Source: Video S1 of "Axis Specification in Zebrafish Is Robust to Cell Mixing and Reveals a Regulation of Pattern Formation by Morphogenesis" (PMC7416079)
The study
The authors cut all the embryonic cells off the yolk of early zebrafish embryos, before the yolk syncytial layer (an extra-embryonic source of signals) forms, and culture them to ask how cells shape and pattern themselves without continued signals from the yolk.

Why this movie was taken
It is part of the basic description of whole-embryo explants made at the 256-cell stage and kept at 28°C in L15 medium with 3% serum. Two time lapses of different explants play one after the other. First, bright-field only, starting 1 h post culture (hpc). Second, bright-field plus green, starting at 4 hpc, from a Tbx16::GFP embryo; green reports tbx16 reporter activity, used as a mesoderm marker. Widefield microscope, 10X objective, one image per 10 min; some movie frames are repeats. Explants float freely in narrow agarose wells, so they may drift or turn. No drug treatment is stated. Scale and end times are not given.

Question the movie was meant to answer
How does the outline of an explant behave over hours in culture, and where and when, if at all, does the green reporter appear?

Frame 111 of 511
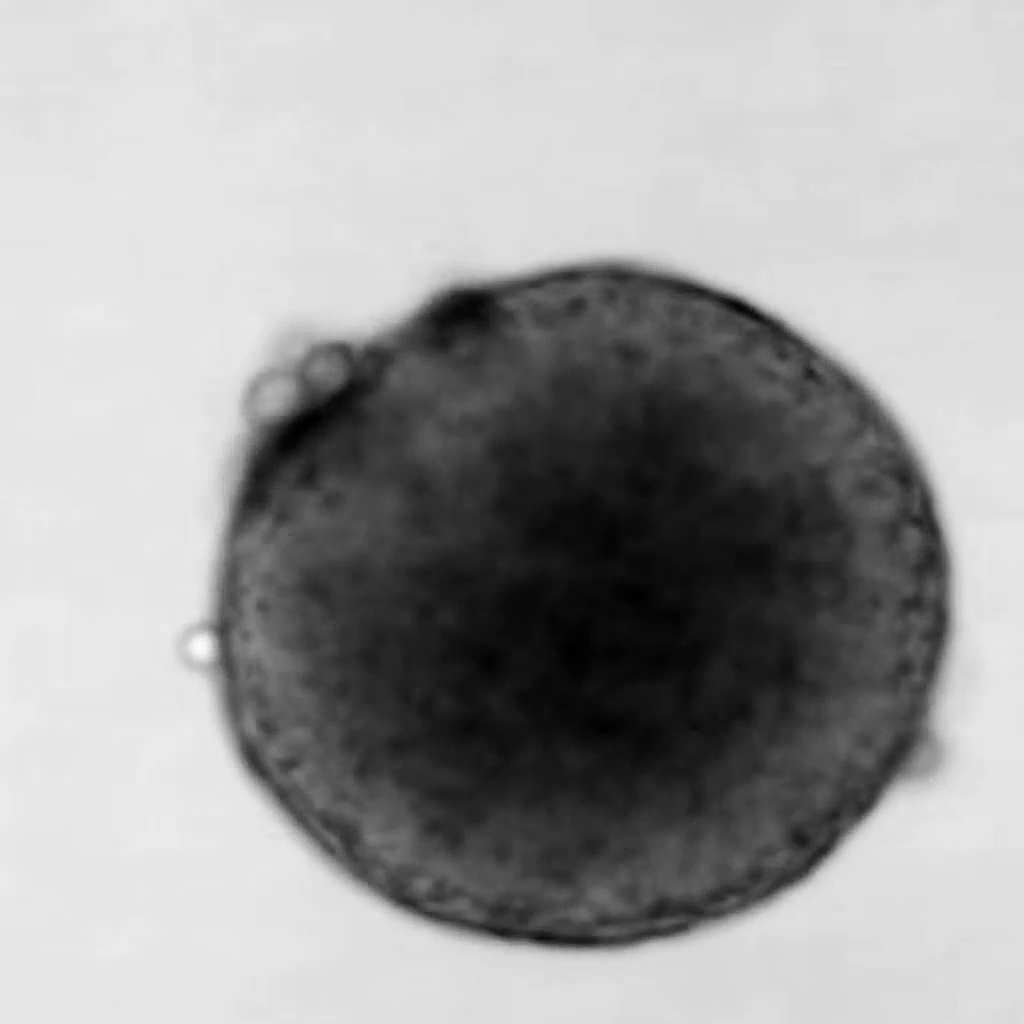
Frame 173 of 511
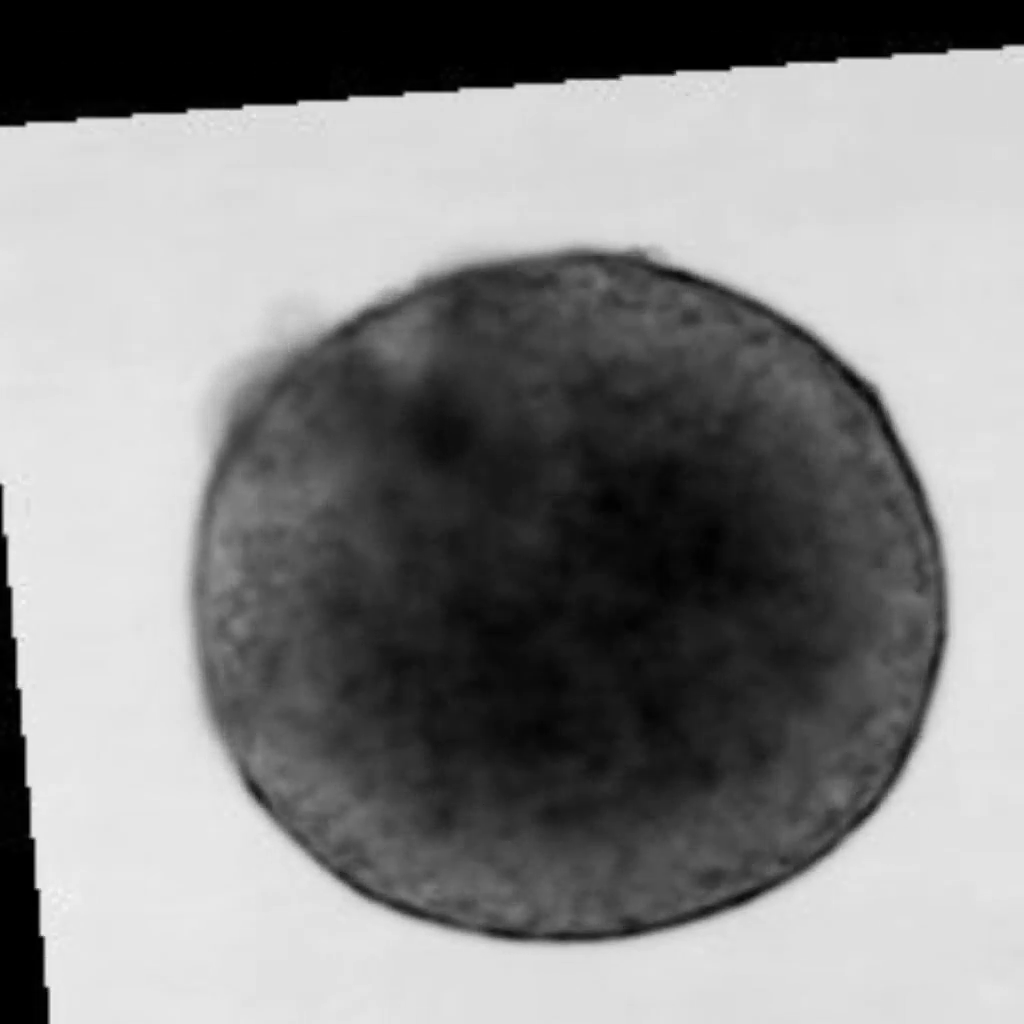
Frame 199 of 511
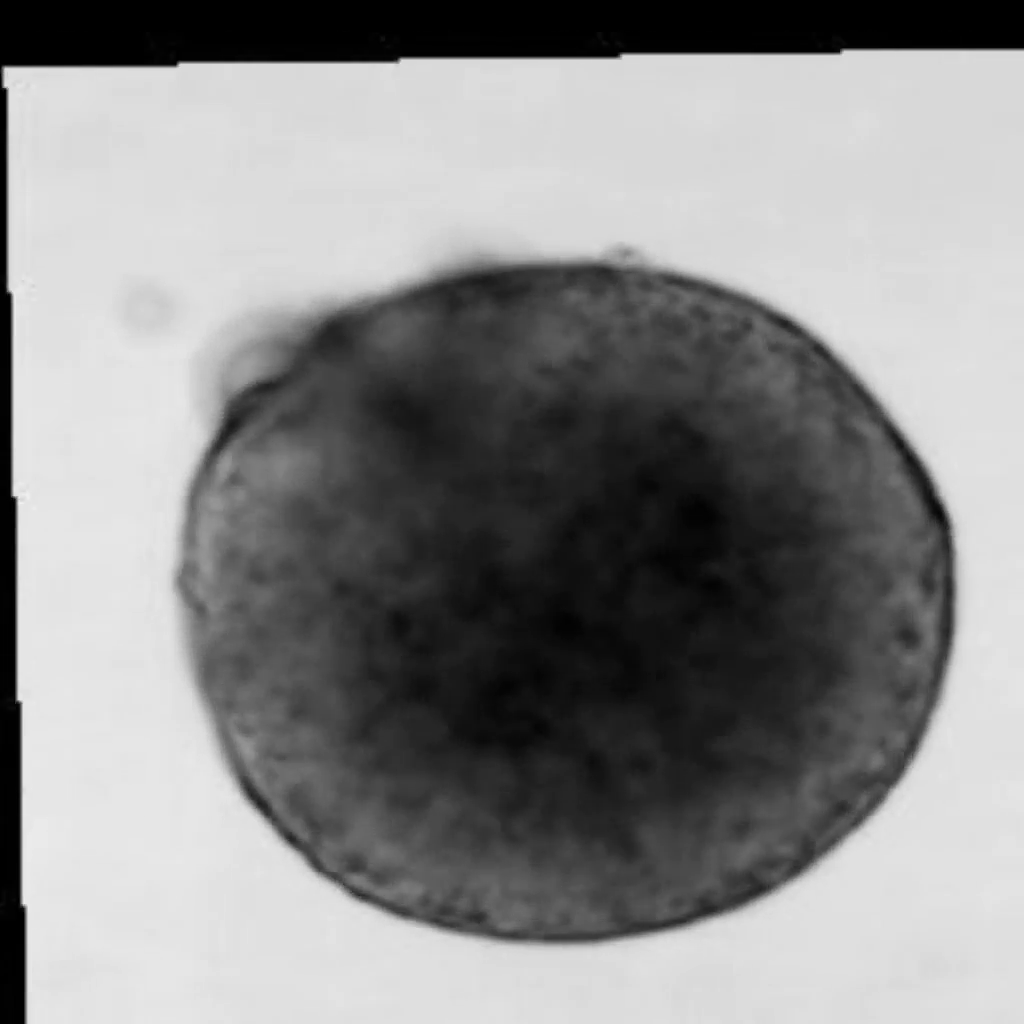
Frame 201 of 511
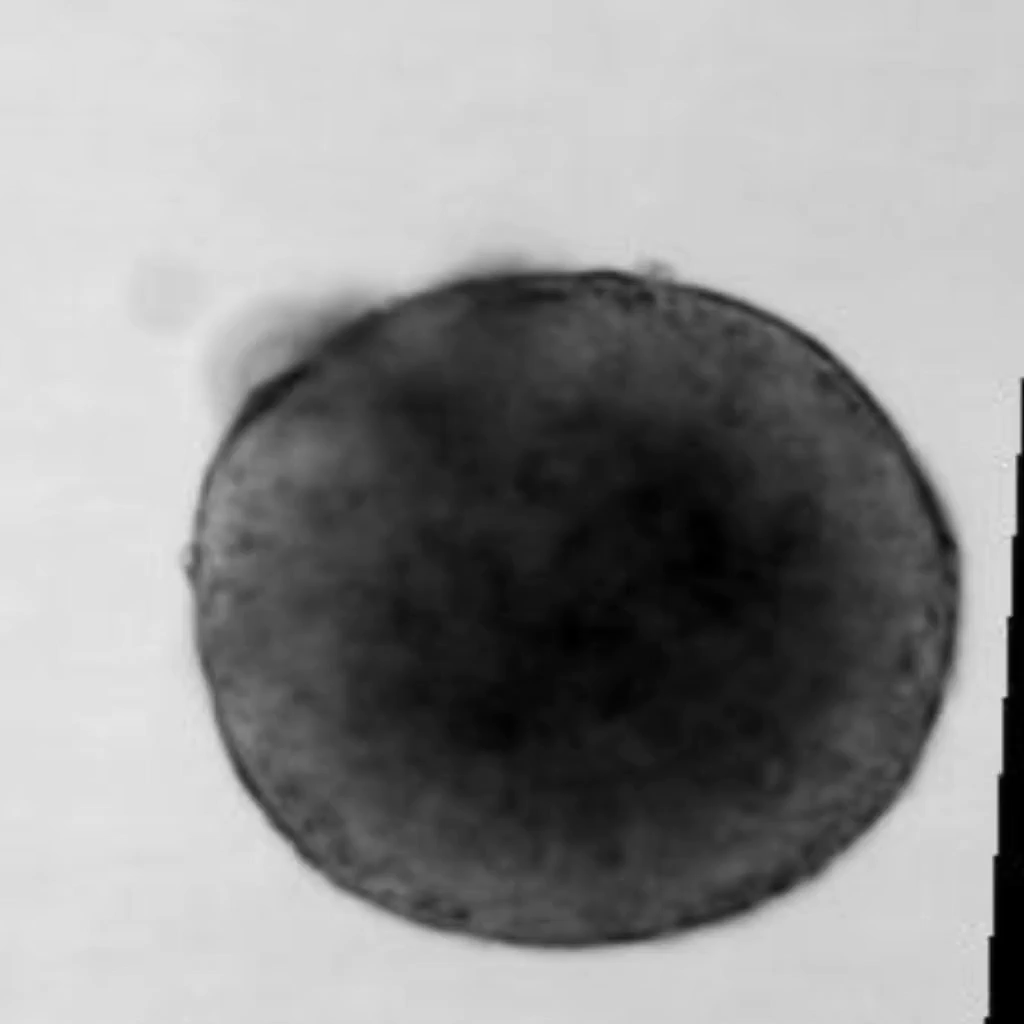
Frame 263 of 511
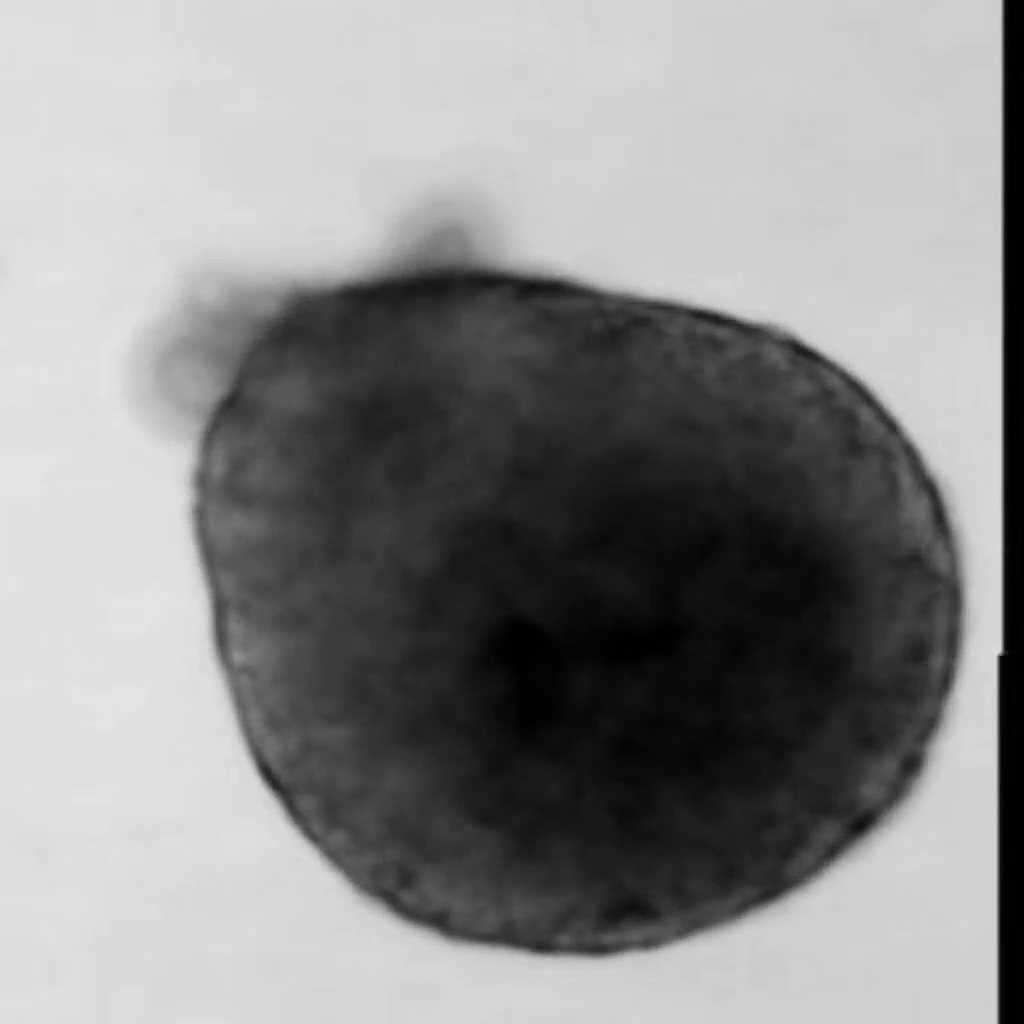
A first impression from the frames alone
The extension forms on the side where the covering layer failed earlier. Seen: the covering layer lifts and collapses on one side by 82, that side goes on shedding, and the explant tapers there from about 248. The early ovalness pointed elsewhere, so the passive shape did not predict the axis. Established: marginal cells near the cut would inherit mesendoderm-promoting cues in the embryo. Inference: either the cut margin is both the weak seal and the future mesoderm, or a locally weakened covering lowers surface tension and lets cohesive tissue bulge there. These predict different results, and the background explains neither. The explant rolled between the two events and this is one explant.

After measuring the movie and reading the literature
Explant grows out where its skin broke earlier
In one cut-out fish embryo (1 of 5 filmed live), the surface blistered and tore at one spot and the body-like extension later grew from that spot, perhaps because it is the healing cut edge, which was not marked in the film.

The tests that would settle this could not be run: the cut edge is not labelled in the movie, and nobody wounded the covering elsewhere. The test that could be run, a search for the same sequence in other live explants, found it in 0 of 4. The finding therefore stands on one explant.

In that explant the first reader was right about what happens. Fluid collects beneath the surface on the upper left, the covering rises into a thin dome with loose cells under it, and the dome is down by frame 82, centred at about 155 degrees. Dark shed material then condenses into one small plug, as a closing wound would. The plug is followed from 143 to 262 at 131-141 degrees, and outgrowth begins at 142-144 degrees, moving to 120-130 later. The explant tilts somewhat or the plug sinks, but features run through this and through the canvas jump at 200, so the shedding side at 199 is very probably the surface that failed at 82. The slight early oval pointed about 40 degrees off the final axis. Chance alone would give such a match in about 7-19% of explants.

A weaker sign, shedding near the active pole, appears in 3 of 4 other explants, scored by eye: the Tbx16::GFP explant, where drift could contribute; the Nodal-reporter explant, where the reporter comes before most debris; and the BMP-reporter explant. The TCF explant has its bleb on the wrong side.

The likeliest reason is a common origin. Schauer and colleagues showed that, in nearly identical explants, Nodal signalling sits at the wounding site, the former blastoderm margin, with little dispersal nearby. A healing cut is a plausible weak seal, so the failure would reveal the site without choosing it. This is inferred, and it sits uneasily with the source paper's finding that marginal cells are dispersed by 5-6 hpc, although a surface site could persist while deeper cells mix.

Mechanical steering is not excluded but is less likely: the explant stays nearly round for about 100 frames after the failure, Nodal activity is already polarised in 4 of 8 explants at 2 hpc, and elongation needs Nodal and Dishevelled. A fluid lift alone does not mark the posterior end; explant 2 has one opposite the green.

I found no report of covering failure as an early marker of the extension site in what I read; Figure 4 and mmc6 were not opened. What is left as new is one visible example of a known relation.

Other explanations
1. Coincidence in one explant (about 22%). For: in-plane chance 7-19% depending on which tip angle is used; 0 of 4 other explants show the sequence; the TCF bleb is on the left while outgrowth emerges at lower right. Against: shedding near the active pole in 3 of 4.
2. Mechanical steering (about 8%): local loss of the covering lowers surface resistance and lets tissue bulge there. For: in this explant failure precedes visible outgrowth at the same place. Against: aspect ratio stays about 1.1 for roughly 100 frames after 82; pSmad2/3 is already polarised in 4/8 explants at 2 hpc, and Nodal inhibition at 1-3 hpc or dominant-negative Dishevelled blocks elongation. Not tested: a wound away from the cut.
3. Outgrowing or Nodal-active cells themselves cause shedding (about 8%). For: in the Nodal-reporter explant the reporter appears before most of the debris. Against: the fluid lift in explant 2 at 502-507 is at the end opposite the green, and Schauer reports cavities typically opposite the extension, so a fluid lift alone does not mark the mesoderm end.
4. Registration or splice artefact (about 2%): black wedges show rotation was corrected and 200 is a canvas jump, but features run through.

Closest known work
NEAREST: PMC7190352 (Schauer et al. 2020, eLife; opened by keyword). Same: 256-cell blastoderm explants round up then form an extension; Nodal activity lies at the wounding site, the former margin, with limited dispersal there; mesendoderm markers lie in or beside the extension; a cavity forms usually at the opposite end. Left as new: only that, in 1 explant, a visible blister and collapse of the covering came earlier at the site of the later extension; the passages returned do not report that.
PMC7416079 (source; opened). Same explants and pole; argues against a lasting marginal pre-pattern; no failure site tracked in what was read.
PMC10911127 (Schauer et al. 2024; opened by keyword, no match on wound, EVL, rupture or cavity; abstract). Nodal triggers elongation by inducing mesendoderm and limiting BMP.
PMC5450835 (abstract only): interstitial fluid and tissue surface tension; background only.
PMC7250581 (abstract only): Nodal and PCP in convergence and extension.

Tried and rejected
Whole-rim debris centroid: it gave scattered angles (48-123 deg at 82-136, 104 deg at 199, 36 deg at 201) that do not match the plug; set aside because the background illumination gradient dominates it. Radius profiles for the S4 BMP and TCF explants showed no clear support; set aside because well edges and halo set the values, so those two rest on viewing only. Aspect ratio of explant 2 before 497 and debris bins crossing the well wall: contaminated by the wall. Third-moment skew is defined only modulo 120 deg and so was not used for direction alone. Assigning hours from frame number: the stated interval is inconsistent with the frame count. Treating any fluid lift as a mesoderm-end marker: explant 2 shows one opposite the green.

